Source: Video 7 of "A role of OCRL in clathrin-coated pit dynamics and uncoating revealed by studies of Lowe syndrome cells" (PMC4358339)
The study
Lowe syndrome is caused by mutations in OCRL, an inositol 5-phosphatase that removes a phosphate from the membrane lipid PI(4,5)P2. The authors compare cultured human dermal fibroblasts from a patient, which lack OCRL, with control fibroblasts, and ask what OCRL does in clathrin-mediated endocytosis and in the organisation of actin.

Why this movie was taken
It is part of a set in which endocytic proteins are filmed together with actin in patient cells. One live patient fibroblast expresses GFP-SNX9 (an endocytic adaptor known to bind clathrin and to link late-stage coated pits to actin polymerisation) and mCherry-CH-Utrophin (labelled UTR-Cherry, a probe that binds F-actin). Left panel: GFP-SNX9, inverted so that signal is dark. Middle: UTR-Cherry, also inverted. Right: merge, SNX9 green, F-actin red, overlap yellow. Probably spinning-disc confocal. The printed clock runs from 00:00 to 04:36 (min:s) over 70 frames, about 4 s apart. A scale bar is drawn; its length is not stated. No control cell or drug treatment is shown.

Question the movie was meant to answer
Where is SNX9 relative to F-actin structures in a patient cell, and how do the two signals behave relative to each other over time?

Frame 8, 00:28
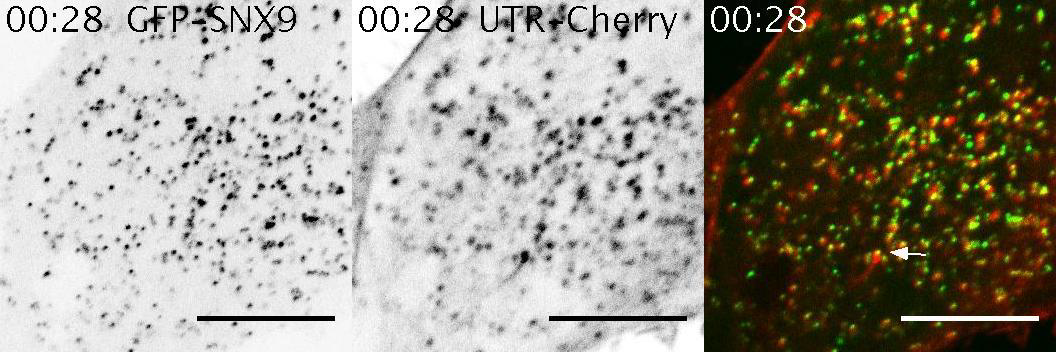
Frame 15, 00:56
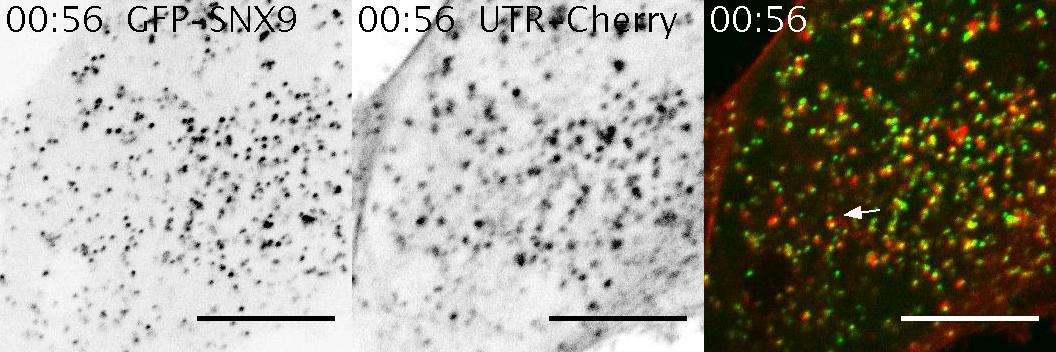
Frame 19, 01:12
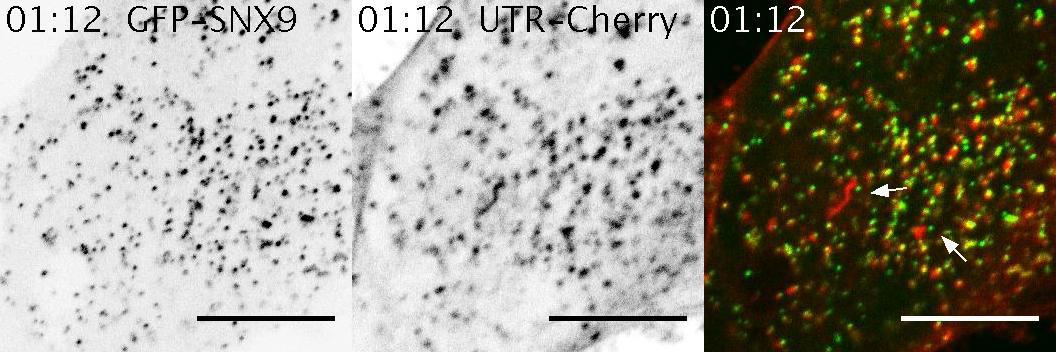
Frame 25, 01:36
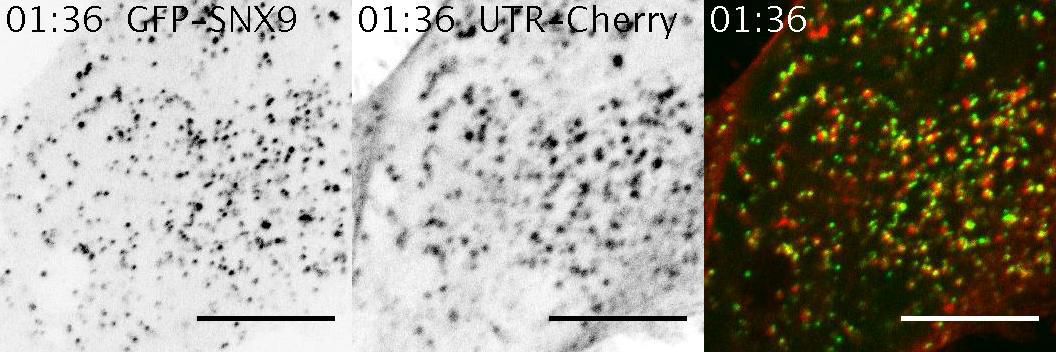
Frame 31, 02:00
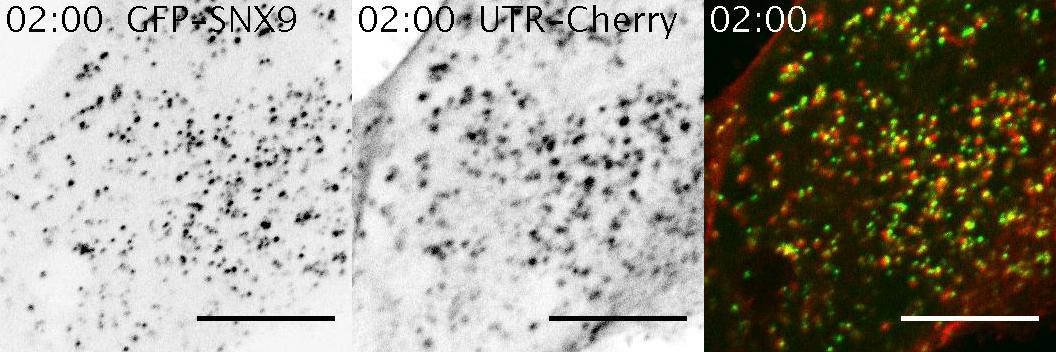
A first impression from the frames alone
A minority of SNX9 puncta become motile, with SNX9 at the front and a polar F-actin tail behind. Seen: on resolved comets SNX9 stays compact at the leading tip, F-actin lengthens behind it, and the tail's rear stays nearly fixed and fades. SNX9 does not coat the tail. The front keeps this arrangement through turns. Known: SNX9 binds phosphoinositides and can stimulate N-WASP-Arp2/3, and comets are reported when PI(4,5)P2 is raised. Inferred: an endocytic membrane that kept its late-stage adaptor, perhaps because its PI(4,5)P2 was not removed, is being propelled by actin. The background predicts co-localisation at pits, not propulsion of SNX9-bearing structures.

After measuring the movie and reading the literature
Endocytic vesicles rocket on actin tails, as published
In one Lowe syndrome patient cell, spots of the endocytic protein SNX9 ride at the front of moving actin comets, which is exactly what the source paper reports and made this movie to show.

Cells lacking the lipid phosphatase OCRL contain membranes that move through the cytoplasm on tails of actin. The question was whether spots of the endocytic adaptor SNX9 ride at the front, and whether that is new. It is real, and it is the published purpose of the movie.

In one patient cell, 3 of 3 tracked comets have a compact SNX9 spot leading and F-actin trailing. Over 16 steps SNX9 is confined to a few pixels at the tip, while actin peaks 8-10 pixels behind. All 16 steps share this polarity and random spots and directions never matched it in 5000 resamples. Because those comets were chosen from the authors' arrows, I also collected elongated actin objects automatically: 78 of 85 have SNX9 at an end, against 64% expected from crowding.

Some measurements count against the tidy description. SNX9 lies at both ends of 53 of those 85 objects, so still images cannot show which end leads; polarity rests on the three moving comets. In the dense half of the cell the excess over chance is small. A nearly fixed tail rear is clean in one comet only. 'Minority' was not measured. Drift and bleaching do not explain the result; sequential acquisition could widen the tip offset but not make the tail.

No other movie films SNX9 with actin. Video 5 shows comets in a patient cell and not, as a population, in a control. Video 6 shows inactive OCRL at a moving actin tip.

Cause is untested in this movie, which has no control, drug, cargo or lipid marker. The paper supplies those tests: about 90% of 500 comets carry SNX9, also seen with endogenous protein; an Arp2/3 inhibitor reversibly removes comets and active but not inactive OCRL suppresses them; SNX9 knockdown reduces them. Weak points remain: a PI(4,5)P2 probe is rarely seen at tips, lipid depletion only halves comet particles, and knockdown varies between cells. Later work argues that PI(3)P is also needed, although a PI(3)P probe was not seen at the tips here.

The caption of this movie already states the finding. What remains is a minor description: in two comets SNX9 keeps the lead through a sharp turn.

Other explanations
1) Chance overlap: real concern for static images (null 64%), but not for 16 of 16 polar steps in 3 comets. As the whole explanation <3%.
2) Sequential channel acquisition shifting green ahead of red: images were taken sequentially, so it could add to the offset; it cannot make tails tens of pixels long. <2%. The lag itself was not measured.
3) SNX9 overexpression artefact: against, endogenous SNX9 caps phalloidin comets and comets form without a GFP construct. About 3%.
4) PI(3)P-bearing early endosomal intermediate rather than purely uncoating failure: against, Rab5 and FYVE not at comet heads; for, Daste et al. find PI(3)P production is needed for comets in OCRL-deficient RPE-1 cells. About 15%; not separable in this movie.
5) Macropinosomes: authors allow these for a small subset of larger vesicles.
6) Evaginated plasma membrane around some comets (Figure 7): not excluded for the left-margin comet, no membrane marker.

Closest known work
Nearest: PMC4358339, the source paper (opened): same cell type, same movie, same observation, same mechanism. Nothing of substance is left as new; only my profile and turn description.
PMC5674896, Daste et al. 2017 (opened): SNX9-driven comets in OCRL-deficient RPE-1 cells and motile PI(4,5)P2/PI(3)P vesicles in extract; differs in cell type, in needing PI(3)P, and in unchanged SNX9 level.
PMC7550850 (opened): alpelisib restores actin in OCRL models, cites comets and SNX9; differs in tissue and aim.
PMC3236215 (search result only): comets induced by Listeria or PI4P 5-kinase.

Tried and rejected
Tail-rear tracking by thresholded component: clean for comet 1 only, failed at its frame 20 and for comet 3. Static shape as a test of polarity: does not separate front from back, since 53 of 85 objects have SNX9 at both ends. Fraction of SNX9 spots that move: not attempted, since about 238 crowded spots at 4 s spacing and out-of-plane comets make it unreliable. Speed in micrometres: bar is 136 px but of unstated length. Comet-shaped streak in the Video 5 control, checked as a counterexample: stays in place over frames 1-14.

